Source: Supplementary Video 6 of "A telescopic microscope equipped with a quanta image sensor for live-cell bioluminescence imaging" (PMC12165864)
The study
The authors build a bioluminescence microscope (QIScope) around a very low-noise camera and test it on live cells, including cells whose extracellular vesicles carry a luciferase.

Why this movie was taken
It is part of a set comparing luciferase sent to different cell locations. Here, live immortalised mouse embryonic fibroblasts stably express NanoLuc luciferase fused to CD63, a tetraspanin used as an exosome marker. There is no excitation light: signal is light made by the luciferase from added Nano-Glo Live Cell Substrate. One panel, false colour, running from dark purple (dim) to pale yellow (bright). Display contrast is set high to show dim signal between the cells, so bright areas may look saturated. The frames were denoised with a neural network using averages of neighbouring frames. Exposure 2 s per frame; no clock or scale bar is visible. Camera pixel 423 nm at the sample; whether the file was resized is not stated.

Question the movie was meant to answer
What CD63-linked signal can be seen in the space between the cells, and does it change position over time?

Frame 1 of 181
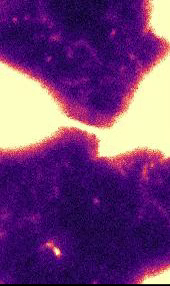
These fibroblasts carry CD63, a tetraspanin that cycles between the plasma membrane and late endosomes. In other cells, CD63 enters vesicles budding into multivesicular endosomes, which either go to lysosomes for degradation or fuse with the plasma membrane and release the vesicles as exosomes. NanoLuc oxidises its substrate with oxygen and needs no ATP, so tagged CD63 can glow inside cells or on membrane that has left them. The experiment asks which CD63-bearing material lies between cells, and whether it moves.

At the start, the cell bodies hold far more reporter than the gaps and saturate at this contrast, so their endosomes cannot be resolved. Two cell regions meet through a narrow bridge, perhaps a process or a contact. The gaps hold sparse, dim puncta, a faint arc in the upper gap, a short streak near a cell margin, and one much brighter elongated deposit in the lower gap. A free exosome would probably diffuse far enough in 2 s to blur, so the distinct spots are more likely vesicles or clusters stuck to the substrate, or membrane on thin processes or retraction fibres. The glow bordering the cells may be thin lamella or spread light. One frame cannot show release or movement.

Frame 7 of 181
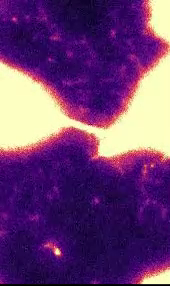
The CD63-bearing material between the cells holds its positions over about 10 s. Most puncta, including the isolated one in the lower gap, and the bright deposit stay where they were. This supports attachment to the substrate or to a stable fibre, since free vesicles would have wandered off.

The faint arc in the upper gap dims but can still be made out, so it is not lost. Below the streak, a forked, arched strand that was hard to see in the noisier first frame now stands out, with a stem running up toward the cell. Its layout is already present when the first few frames are taken together, so the clearer shape mostly reflects lower noise. A thin, branched membrane process is the likeliest source; the smeared tracks of moving vesicles would not keep one outline.

The streak now resolves into separate puncta, though reduced noise may account for that too. The cell margins barely move, and no release from a cell is visible.

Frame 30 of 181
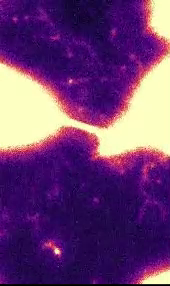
One CD63-bearing punctum travels through the upper gap while most of the material stays anchored, over about 38 s. Until about frame 21 it creeps only about 4 µm in 32 s, keeping a compact outline. It then blurs and moves on faster along the margin of the left cell, and by frame 28, about 12 s later, it lies roughly 8 µm further on, at the end of a faint line already present at frame 7. There it brightens strongly at frames 29 to 30. The dim positions at frames 22 to 27 link the two, so one vesicle or cluster is the simplest reading, although a second particle arriving cannot be fully excluded.

Slow creep followed by a faster run fits a vesicle that is loosely held and then let go, or one carried along a thin process; a freely diffusing exosome would probably have blurred throughout. Its brightening could be movement into focus.

Beside the lower cell margin, the spots near the cell vary in brightness while the forked strand keeps its outline, which favours a tethered membrane process. The bright deposit and isolated punctum stay put, and no release from a cell is visible.

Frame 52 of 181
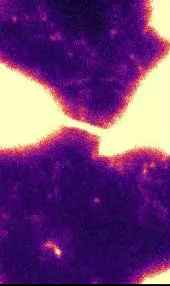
The travelling CD63 punctum keeps moving after its bright pause, over an interval of about 36 s. It leaves the faint line at frames 31 to 33, is drawn out into a smear along its path at frames 34 to 35, and is compact again by frames 36 to 37, about 4 µm further on and closer to the left cell. It stays there to about frame 41, then sinks into the glow bordering that cell. Since frame 1 it has gone about 16 µm in 60 s. A smear lying between two compact positions is direct evidence of movement within an exposure or two. Diffusion close to the surface or carriage along a thin process would both fit. It may have reached the cell edge or left focus, but uptake is not shown. A spot in the rim further toward the bridge at frames 45 to 46 may be the same particle, though the link is unseen.

The faint line remains after it passes, so general loss of luciferase output is not the cause. Beside the lower cell margin the fork dims but keeps both arms, while two compact spots stand out near the cell by frames 48 to 52. The isolated punctum and bent deposit stay anchored.

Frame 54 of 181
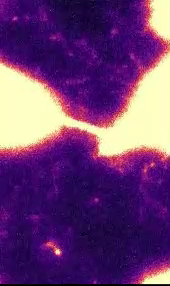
Over about 4 s, the CD63-bearing material between the cells stays largely in place. The isolated punctum, the bent deposit and most puncta in the upper gap hold their positions, which again fits attachment. The deposit's small changes in shape are no larger than frame-to-frame noise.

The two compact spots beside the lower cell margin persist and now appear joined by a short, faint bridge, so they may be CD63-rich patches on one process rather than two separate vesicles. The forked strand below them stays dim but in place, and its brightness changes no more than noise.

Elsewhere in the lower gap, a very dim spot beside a faint, roughly vertical line loses its definition after frame 52 while the line remains. A weakly held vesicle could have moved off, but the signal is too close to the noise to say. No release or uptake is visible.

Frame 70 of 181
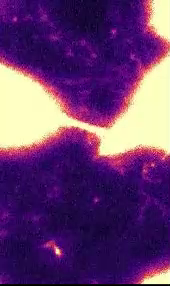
The anchored CD63-bearing strands vary in brightness over about 26 s without travelling away. Beside the lower cell margin, the dim fork becomes clearer from about frame 61, in the same place and with the same two arms. A fixed, branched process moving slightly through focus would do this. The two compact spots above it now sit on a curved, hook-like strand, strengthening the idea that they share one process.

In the upper gap, a compact spot brightens on the faint arc from about frame 59 and stays there, while the rest of the arc resolves into smaller dots. CD63-rich membrane may have gathered at one point on a strand, or a vesicle may have settled; no approach is visible.

In the lower gap, the hazy patch along the faint vertical line grows more distinct and stays put. The isolated punctum and bent deposit remain anchored.

By frames 66 to 70 the signal thickens at the cell edge just below the bridge. A small protrusion or CD63-rich endosomes nearing the edge could explain this, but no vesicle is seen leaving.

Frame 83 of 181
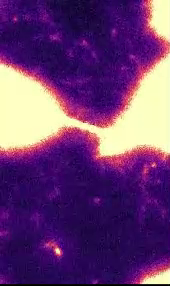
The CD63-rich material beside the lower cell margin keeps reshaping over about 22 s, and now looks more like one connected structure. The hook seen at frame 70 opens by about frame 77 into a straighter strand running from the two compact spots toward the fork. That suggests hook and fork belong to one flexible process rooted near the cell, although separate strands could overlap in projection.

The hazy patch in the lower gap stays in place, yet its brightest part shifts and it changes between a compact spot and an oblique streak. A loosely tethered cluster or short membrane strand would behave this way, although at this dimness noise contributes.

At the cell edge below the bridge, the thickened signal recedes while the corner brightens around frames 76 to 81, then fades. CD63-rich endosomes or membrane may have shifted along the edge, and nothing is seen leaving. In the far row of the upper gap, one punctum nearly doubles in brightness at frames 77 to 78 without moving, perhaps as another vesicle passed or as it came into focus. The isolated punctum and bent deposit remain anchored.

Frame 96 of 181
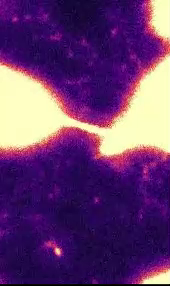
CD63-bearing signal withdraws slightly at the cell edge just below the bridge over about 22 s. The dim rim cuts a small notch into the bright cell edge by about frames 88 to 89, which deepens and is still there at frame 96, while the bright edge moves inward by well under a micrometre. CD63-rich endosomes leaving thin peripheral cytoplasm, or a small retraction of the edge, could produce this. No vesicle is seen leaving.

Beside the same cell's lower margin, the outer of the two compact spots dims while the inner one brightens by frame 89. A bent strand then links them clearly at frames 92 to 94, strengthening the case for one process along which CD63-rich membrane may shift, although tilt through focus could do the same. The fork below alternates between arched and patchy without drifting away.

The hazy patch in the lower gap tightens briefly near frame 88, then is about a quarter dimmer at frame 96, so it stays attached and only its focus or shape seems to change. The isolated punctum and bent deposit remain anchored.

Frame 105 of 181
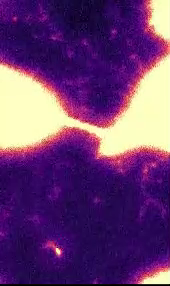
The isolated CD63-bearing punctum in the lower gap softens and dims more than at any earlier time, although it does not travel. It stays sharp to frame 99, is dimmer and broader by frame 101, and remains a faint blur in the same place at frame 105, about 14 s into the interval. The bent deposit stays bright, so a general loss of luciferase substrate is unlikely. The punctum may have lifted slightly on a flexible tether, or a cluster may have loosened or lost some vesicles. A small focus shift is also possible, since parts of the puncta row in the upper gap soften too. Earlier notes called this punctum anchored: its position still supports that, but the attachment may not be rigid.

Beside the lower cell margin, the fork turns patchy, then returns as a clear arch by frames 103 to 105, again fitting a tethered process. The notch in the bright cell edge below the bridge becomes more pointed, with no visible release.

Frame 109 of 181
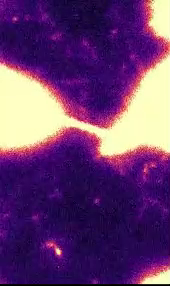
The isolated CD63-bearing punctum regains its compact form in the same place by about frames 108 to 109, within 8 s. This weakens the earlier suggestion that a cluster had loosened or shed vesicles. Reversible motion on a short tether, or a brief focus shift, explains it better.

The hazy patch in the lower gap draws out into a faint, roughly vertical streak at frames 106 to 108, and a smaller spot stands out at frame 109, with little change in its total light. A flexible strand or loosely tethered cluster swinging through focus fits this better than vesicles being lost and replaced.

Beside the lower cell margin, the inner compact spot brightens and lengthens into a bent strand while the fork below turns patchy. CD63-rich membrane may be shifting along this process, or the process may be tilting. The bent deposit and the notch in the cell edge hold, with no visible release.

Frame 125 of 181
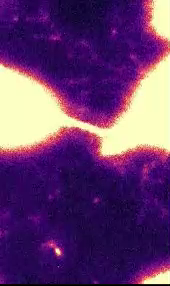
The CD63-bearing material keeps to its established sites over about 26 s, with only the tethered structures rearranging. Beside the lower cell margin, the bent strand loosens by frames 112 to 114. By about frame 117 a faint, roughly vertical strand runs from it down toward the fork, again suggesting that the two belong to one process. The compact part brightens once more at frames 121 to 123, but the fork has softened to a haze by frame 125, so the lower part has probably moved slightly out of focus.

The hazy patch in the lower gap falls to about half its brightness around frames 117 to 119, then returns at the same site as a small oblique pair of spots. Recovery in place favours a tethered strand or cluster over chance arrivals.

The isolated punctum stays compact throughout, so its earlier blurring was brief. The rim just below the bridge brightens at frames 121 to 123 while the edge holds its position, perhaps as CD63-rich endosomes or membrane near it. No release is visible.

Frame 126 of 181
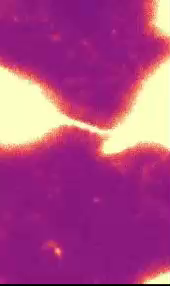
The CD63-bearing material most likely did nothing new here. Within one exposure, about 2 s, the gaps brighten almost evenly, with no gradient away from any cell, and in the authors' wider view of these cells the rise spans hundreds of micrometres. A burst of released vesicles or leaked luciferase would start near one margin and spread, and diffusion could hardly fill so large an area so fast. Extra substrate should raise output at labelled sites too, yet the bent deposit looks dimmer and the saturated area of the cells shrinks by about 15%. Dim areas rising while bright ones fall points to image processing or scaling. In the wider view a small bright point ringed by a dark disc appears at the same moment in an empty gap, so one corrupted exposure that upset the denoising is the probable cause.

The isolated punctum, the bent deposit and the brighter upper-gap puncta keep their positions, so attachment still holds. The fork and the hazy patch are too faint against the raised background to judge, and the apparent narrowing of the cells is not evidence of retraction.

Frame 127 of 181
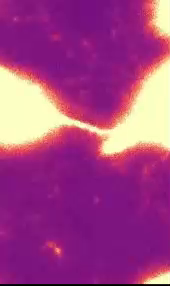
The CD63-bearing material itself appears unchanged, and the glow that filled both gaps at frame 126 is only slightly weaker about 2 s later. It falls by roughly an eighth in both gaps together, not progressively toward or away from one cell. Released vesicles or leaked luciferase would be expected to spread or clear from a margin, so the even change strengthens the view that the rise came from processing rather than from secretion.

As the background drops a little, dim structures show again at their old sites: small spots beside the lower cell margin, where the tethered process lies, and a faint pair at the site of the hazy patch. They were probably masked rather than lost, although their shapes are still too faint to show any new bending.

The bent deposit, the isolated punctum and the main upper-gap puncta hold their positions, which again fits attachment. The punctum looks slightly softer and the deposit more clearly two-part, but contrast is reduced everywhere, so neither change can be read as biology. No release is visible.

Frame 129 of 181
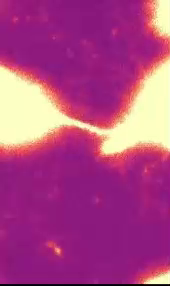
The CD63-bearing material shows no reliable change here. Frames 127 and 128 are the same exposure, so only about 2 s pass before frame 129. Several upper-gap puncta look brighter or dimmer while keeping their positions, but every faint structure has lost about two thirds of its usual contrast and the gaps are unnaturally smooth, so these differences cannot be read as vesicles rocking through focus.

The background rises again in both gaps together, back to its level at frame 126, with no gradient from a cell. Two equal bright exposures around a slightly dimmer one fit a single faulty exposure blended into its neighbours, because each frame averages adjacent ones. A burst of secretion would not rise, dip and rise evenly over the whole field.

Beside the lower cell margin, one spot is visible where the tethered process lies. The isolated punctum, the deposit and the notch in the cell edge hold, with no visible release.

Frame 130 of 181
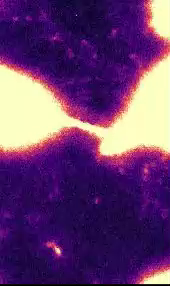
The CD63-bearing material keeps its arrangement while the added glow vanishes from both gaps within one exposure, about 2 s. Secreted vesicles or free luciferase could hardly clear so fast and evenly, and substrate loss is unlikely because the bent deposit brightens. The image also turns from smooth back to grainy, as expected once the faulty processing ends.

The upper-gap puncta regain their usual contrast in place, and none has moved across the disturbance, so their attachment holds and their uneven brightness at frame 129 was probably not biological.

Beside the lower cell margin, the compact spot is drawn out again, with the fork below it where the tethered process lies. The hazy patch reappears at its old site as a faint streak, so both were probably masked. The isolated punctum holds, as does the notch in the cell edge, with no visible release.

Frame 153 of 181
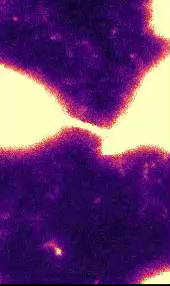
The process beside the lower cell margin again looks like a single structure, over about 38 s. By frames 137 to 141 a nearly continuous CD63-bearing strand runs from the compact spots into the fork, as it did near the start of the movie, then breaks into patches by frames 145 to 153. Its beaded look could reflect CD63-rich patches or vesicles on a thin membrane process, which probably came into focus and went out again.

In the upper gap, a faint line near the left cell gathers a brighter short streak at frames 134 to 138, which thins and fades by frame 145. A second flexible strand could do this, or a vesicle pausing there, but no travel along the line is visible. One punctum above it nearly vanishes by frames 138 to 142 and returns in place by frame 149. Rocking on a tether would explain this, although noise remains possible.

The hazy patch tightens briefly near frame 138. The isolated punctum, softer at the end, and the bent deposit stay anchored, with no visible release.

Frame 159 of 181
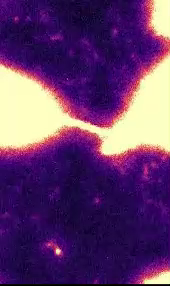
The loosely held CD63-bearing material flexes again over about 10 s, while the attached sites stay put. In the lower gap, the hazy patch draws out into a faint, roughly vertical streak at frames 154 to 156, then shortens to a small pair of spots in the same place. This repeats the stretching seen around frames 106 to 109 and further favours a tethered strand or cluster swinging through focus. A second diffuse patch, between it and the bent deposit, tightens to a spot by frame 156 and is fainter at frame 159. The background also darkens there, so that last dimming may not be loss.

In the upper gap, the dim arc present since the start shows clearly around frames 154 to 156, then looks like a looser diagonal row, as a flexible strand might. Beside the lower cell margin, the inner compact spot brightens and lengthens as the fork weakens, a pairing also seen at frame 109.

The isolated punctum is compact again in place, so its softness at frame 153 was brief. The deposit holds, with no visible release.

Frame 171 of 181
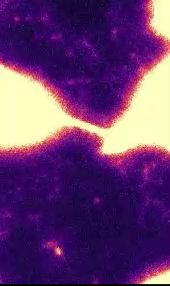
The tethered CD63-bearing strands flex again over about 20 s, and nothing enters or leaves the gaps detectably. Beside the lower cell margin, the bright inner spot spreads into a hooked strand by frames 161 to 167 and is dimmer by frame 171, while the forked, arched pattern below it becomes clearer. This reverses the pairing seen at frame 159, so the two parts probably take turns in focus as one process tilts. CD63-rich membrane shifting along it remains possible.

In the lower gap, the hazy patch stretches once more into a faint, roughly vertical streak by frames 169 to 171. The second diffuse patch is visible again at its old site, so its fading at frame 159 was not lasting loss.

In the upper gap, a punctum near the right cell sharpens at frame 165, then softens in place, and the faint line near the left cell becomes more beaded by frame 171. The isolated punctum and bent deposit stay anchored. The bridge and the notch in the cell edge below it hold their shape, with no visible release.

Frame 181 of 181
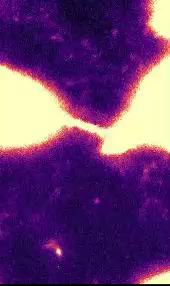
Most CD63-bearing material ends the movie where it began: attached sites hold while tethered strands flex, over a last interval of about 18 s. Beside the lower cell margin, the inner spot opens into a hook by frames 174 to 176, straightens by frame 179 and is diffuse at frame 181, as the fork softens to haze. Both parts fade together here, so they do not always take turns in focus as suggested at frame 171.

The hazy patch shortens from a streak to a small spot at its old site. In the upper gap, the faint line near the left cell is clear to frame 174, then breaks up, probably by leaving focus. A small bright lump at the cell edge below the bridge is clearest at frames 173 to 174 and merges back into the rim, so it was not release.

The isolated punctum and bent deposit remain anchored. Two things differ from the start: the punctum that crossed the upper gap has not returned, and the right cell's edge on the lower gap now lies about 1 to 2 µm farther back. Neither secretion nor uptake was seen.

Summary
CD63 cycles between the plasma membrane and late endosomes, and in other cells it also leaves on exosomes. The fused NanoLuc makes light wherever CD63, substrate and oxygen meet. Over 5 min (151 exposures of 2 s; every sixth file frame is a repeat), the cell bodies held far more reporter than the gaps. One CD63-bearing punctum crossed part of the upper gap: it crept about 4 µm in the first 32 s, ran about 8 µm further by 44 s, paused brightly at frames 29 to 31 (about 48 s), moved on another 4 µm, and faded into the glow beside the left cell by about 70 s (frame 43). Most other puncta, the isolated lower-gap punctum and the bright bent deposit kept their places, so they were probably attached. Beside the lower cell margin, a branched strand with compact spots kept its outline throughout while its parts brightened and dimmed, as a tethered membrane process would. A hazy lower-gap patch and an upper-gap arc also persisted. Even background jumps at frames 126 to 129 (about 3.5 min) affected the whole wider field and came from image processing, probably one faulty exposure, not secretion. No release or uptake was visible.

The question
Answered for visible signal. The signal between the cells consists of sparse puncta, faint flexible strands, hazy patches and one bright deposit; frames 1, 70, 109 and 181 show the lasting sites. Most of it changes brightness or shape without travelling. One punctum clearly changes position, about 16 µm in the first 60 s, seen at frames 1, 21, 30 and 37, with a smear along its path at frames 34 to 35. The authors mark this region as containing diffusing particles, which fits. Its slow start is less than a free exosome should move, so it was probably held loosely at first. The movie cannot show whether puncta are exosomes, larger vesicles or membrane still joined to cells. Fast free vesicles would blur in a 2 s exposure or be lost in averaging, so their absence is not established.

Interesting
First, the travelling punctum alternates between creeping, a quicker run, a bright pause on a faint line, and another run toward the left cell. Moderately sure it is one particle, because dim positions link the stages at frames 22 to 27. It could diffuse near the substrate or be carried along a thin process. A membrane dye with faster imaging, and actin inhibition, would separate these.

Second, the compact spots and fork beside the lower cell margin may be one thin branched process carrying CD63-rich patches; a nearly continuous strand is seen at frames 5 to 19 and 137 to 141, and the inner spot tends to brighten when the fork dims. Moderately sure. Fast z-stacks would separate tilting from transport.

Third, the bent deposit is much brighter than any other lasting gap signal, about 8 µm long, and seems separate from the cells. Embryonic fibroblasts can leave migrasomes 0.5 to 3 µm wide on retraction fibres [PMC10120322], so this could be a cluster of them or of other vesicles on a fibre. Low confidence. Imaging earlier migration, TSPAN4 and electron microscopy could identify it.

Fourth, the right cell's edge on the lower gap receded by roughly 1 to 2 µm, beyond slight drift, while the left cell's edges and the bridge held. This could be slow retraction or CD63-bearing endosomes leaving thin peripheral cytoplasm. Membrane and actin labels, with myosin inhibition, would test it.

